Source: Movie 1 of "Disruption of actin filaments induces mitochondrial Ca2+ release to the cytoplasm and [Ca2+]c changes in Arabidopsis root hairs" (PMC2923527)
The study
The authors use drugs that act on actin filaments, latrunculin B (Lat-B, depolymerizes them) and jasplakinolide (stabilizes them), on root hairs of Arabidopsis thaliana seedlings, and ask whether the actin cytoskeleton has any bearing on calcium in mitochondria and cytoplasm.

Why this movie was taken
It is the original example image series for the Lat-B treatment. One living root hair was loaded with Rhod-2 (red), a positively charged calcium indicator used to label mitochondria, brighter when calcium is higher; the authors measure the bright spots as single mitochondria or their aggregates. Single panel, red channel only, confocal optical sections. The first frame is before treatment; all others are after adding 500 nM Lat-B. The caption gives 50-s intervals within a 10-min treatment; the file has 11 frames, some apparently repeated, so exact frame times are unsure. No clock or scale bar is printed.

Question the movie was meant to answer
Does the Rhod-2 signal in the root hair change or stay the same over time after Lat-B is added, and if it changes, where and how?

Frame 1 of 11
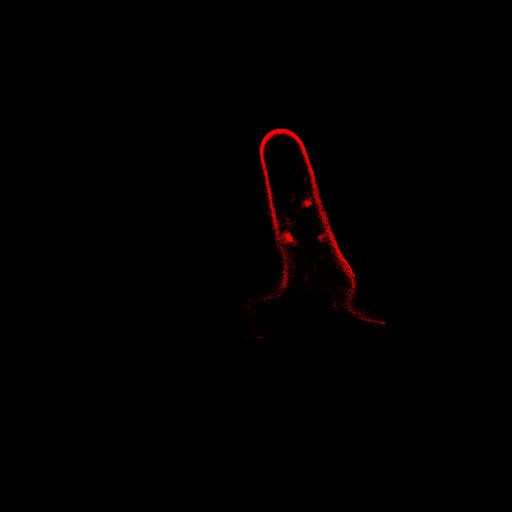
This is a single root hair, a tubular outgrowth of a root epidermal cell whose wide base is still in view. In growing hairs generally, secretory vesicles fuse at the dome, guided by fine actin and a tip-high cytosolic calcium gradient, while myosins haul mitochondria along actin cables in the shank. Mitochondria also take up calcium, so they can buffer the cytosol around them. Lat-B binds actin monomers and so makes filaments disassemble; the experiment asks whether losing them alters the calcium that Rhod-2 reports.

Before the drug, the hair holds only a few Rhod-2-bright bodies, three clear clumps in the shank close to the side walls with fainter specks around them. They span roughly a sixth to a third of the hair's width, which with their irregular outlines suits mitochondrial aggregates better than single organelles, and they probably sit in thin cortical cytoplasm around a vacuole, which would explain the dark core. The dome's interior is almost unlabelled, so any calcium gradient there is not registering in this dye. The cell's outline, especially around the apex, is as bright as the core of the strongest clump; this is probably cationic dye held by the negatively charged wall, perhaps with some cortical cytoplasm, so it cannot be read simply as calcium. Both reach the top of the recorded range, so the true starting level is underestimated. The resting state is therefore low internal signal with a few discrete bright sites. One frame cannot show whether the hair is growing or streaming.

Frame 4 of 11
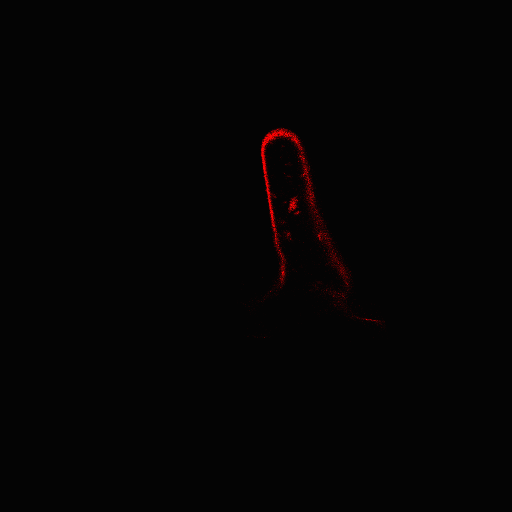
In the first minutes of Lat-B, the hair's mitochondria show no general Rhod-2 rise; one bright aggregate leaves its site and the basal pair fades in place. In the first frame after the drug all three clumps are still where they were. In the next, the upper flank clump is gone from beside the wall, and an elongated cluster with a small satellite shines nearer the midline, where it remains. It may be the same body displaced inward by about a fifth of the hair's width, but the gap between frames is too long to prove identity. One wall turns broad and dim in the same step, so the section has also moved to another depth. By frame 4 the basal clump is down to about a third of its starting peak brightness and its partner to about three-quarters, while the sharper wall has lost only a tenth; since neither clump has moved, focus may account for much of this, and it need not mean lost calcium.

In other Arabidopsis root hairs, far less Lat-B (10 nM) immobilised most mitochondria within 2 minutes while thick basal cables survived (PMC2694364), so an early shift followed by stillness would fit a last haul on surviving cables. The dome and upper shank gain a weak haze and specks in the first two frames after the drug, mostly faded by frame 4. This could be a brief cytosolic rise, but it is only one or two percent of the recorded range, and small changes in the detector's baseline could mimic it. The apex has not advanced.

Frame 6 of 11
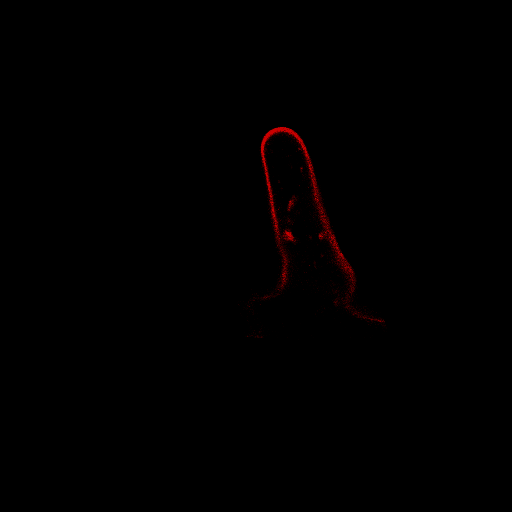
Several minutes into Lat-B, the remaining mitochondrial aggregates stay put while their apparent brightness changes with the depth of the section. The midline cluster still dominates in frame 5. In frame 6 the basal clump more than doubles in peak brightness at the same spot, its partner holds its place on the opposite flank, and the midline cluster narrows to a slim, dimmer streak without its satellite. The far wall has sharpened and the hair's profile has widened almost to its pre-drug width, so the section has come back close to the plane seen before the drug.

That makes a fairer comparison with the start. The basal clump and its partner are both at about 70-75% of their starting peaks, and the sharp wall has fallen just as far, so the return of the basal clump is recovered focus rather than a calcium rise, and dye loss or bleaching could explain the dimming so far. The upper flank clump, however, is absent from its old site even in this plane, so it has moved, or has lost its signal. Lost actin transport could explain the stillness of the others, though the basal pair kept the same sites from before the drug and large aggregates may move little anyway. The dome interior stays nearly unlabelled, with only faint specks below it, and the apex shows no clear advance.

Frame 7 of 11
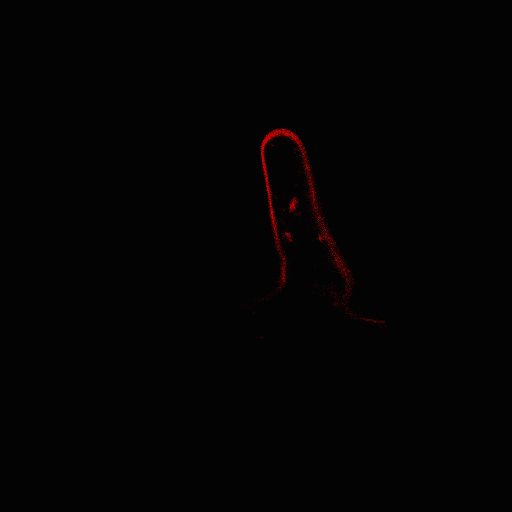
The mitochondrial aggregates are still holding their places, with no overall Rhod-2 rise several minutes into Lat-B. Their brightness has swapped: the midline cluster is broader and brighter, with a faint satellite beneath it again, while the basal clump has shrunk and dimmed and its partner on the opposite flank is little changed. This largely restores the earlier pattern of a strong midline cluster and a weak basal clump.

A reversal like this does not suggest progressive calcium loading. The far wall is again broad and diffuse and the hair's profile slightly narrower, so the section has probably moved off the widest plane, and aggregates lying at different depths would then brighten and fade in turn. Opposite local calcium changes remain possible but are not needed to explain it.

The fixed positions fit lost actin-based hauling, though anchoring or crowding in thin cytoplasm could also hold large aggregates. The dome interior stays nearly unlabelled and the apex shows no advance.

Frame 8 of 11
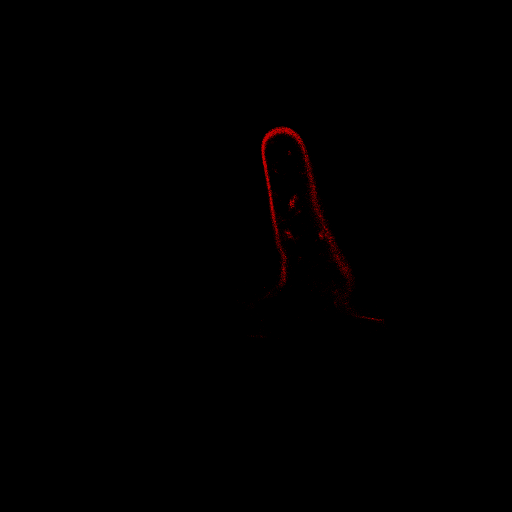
The mitochondrial aggregates remain at their sites with no broad Rhod-2 rise; what change there is, is a loss in one of them. The midline cluster has thinned into a dimmer, ragged streak with about two-thirds of its previous total signal, and its satellite is now a faint fleck, while the basal clump is only slightly dimmer and its partner unchanged. The far wall is still broad and diffuse and the sharp wall has kept its brightness, so this step comes without an obvious change in focus or general bleaching. Against frame 5, cut at a similar depth, the cluster has lost about half its total signal while the sharp wall lost about a tenth. This could mean a local fall in mitochondrial calcium, but slight drift or rotation of the cluster, or dye leaving those mitochondria, would look the same, and the basal pair shows no comparable fall over that time.

A small faint body now shows just behind the dome, where the interior was almost empty. It may be a mitochondrion that drifted into the section or became brighter, but one weak spot does not establish either. The tip and the aggregates have shifted together by a similar small amount, which points to movement of the whole hair rather than tip growth.

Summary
A growing root hair typically uses actin cables to move mitochondria and fine actin to guide vesicles to its tip. Mitochondria can take up and release calcium, so disturbing actin might alter both their positions and their calcium. Before Lat-B, this hair held three clear Rhod-2 aggregates in the shank and an almost unlabelled dome. All three were still in place in the first frame after the drug. By frame 3 the upper flank aggregate had left its site and a midline cluster was bright; by frame 4 (nominally 2-3 min) the basal clump was faint. At frame 6 (about 4-5 min), with focus back near the starting plane, the basal clump was bright again while the midline cluster had dimmed; at frame 7 the pattern reversed. At frame 8 (about 6 min) the midline cluster weakened without a clear focus change. Frames 9 and 10 look much like frame 8, and at frame 11 the midline cluster is almost gone and the basal pair are at their dimmest. The basal pair kept their sites from before the drug to the end, the midline cluster from frame 3. The apex never advanced. Focus shifts explain much of the flicker. All 11 frames are separate scans, none repeated, but exact times are uncertain.

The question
The Rhod-2 signal falls after Lat-B, mainly in the shank aggregates, with no sustained rise anywhere. Frames 1, 6 and 11 compare best, because the hair is cut at nearly its full width. At frame 6 the basal pair had fallen to about 70-75% of their starting peak brightness, exactly as the wall had. By frame 11 the basal clump was near a third and its partner near a half, while the wall kept about 60%. The aggregates therefore end up losing more than the wall does, which is compatible with a modest fall in mitochondrial calcium. It does not prove one: small depth differences, faster bleaching or loss of dye from mitochondria could do the same, frame 1 is partly saturated, and this is one hair without an untreated control. The dome shows only a weak, brief haze just after the drug, at the edge of detection, so the movie cannot say where any released calcium went.

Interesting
1. The upper flank aggregate is absent at frames 6 and 11, when the plane resembles frame 1. It may have moved to the midline before actin transport failed, or lost calcium in place; moderate to high confidence that the change is real, low on its cause. Image a mitochondrial GFP with Rhod-2 in rapid z-stacks, with a solvent control.

2. The aggregates then stay at nearly fixed sites, and the tip does not lengthen. In other Arabidopsis hairs 10 nM Lat-B stopped most mitochondria within 2 minutes (PMC2694364), and hairs elongating at their peak rate of 1.3-1.7 µm/min (PMC7504304) would have lengthened by more than 10 µm over this movie. But the basal pair had not moved by the first frame after the drug either, so anchoring, crowding or an already mature hair could explain it; high confidence in the stillness, low in the cause. Track mitochondria and tip before and after Lat-B with an actin marker, then wash out the drug.

3. The cell outline starts as bright as the strongest aggregate and fades steadily to about 60%, with no matching lasting rise inside. It probably reflects wall-bound dye that is bleaching or washing away, which makes it a rough yardstick for the aggregates; moderate confidence. Plasmolyse the hair to separate wall from membrane, and compare with a genetically encoded mitochondrial calcium sensor, which should not label the wall.

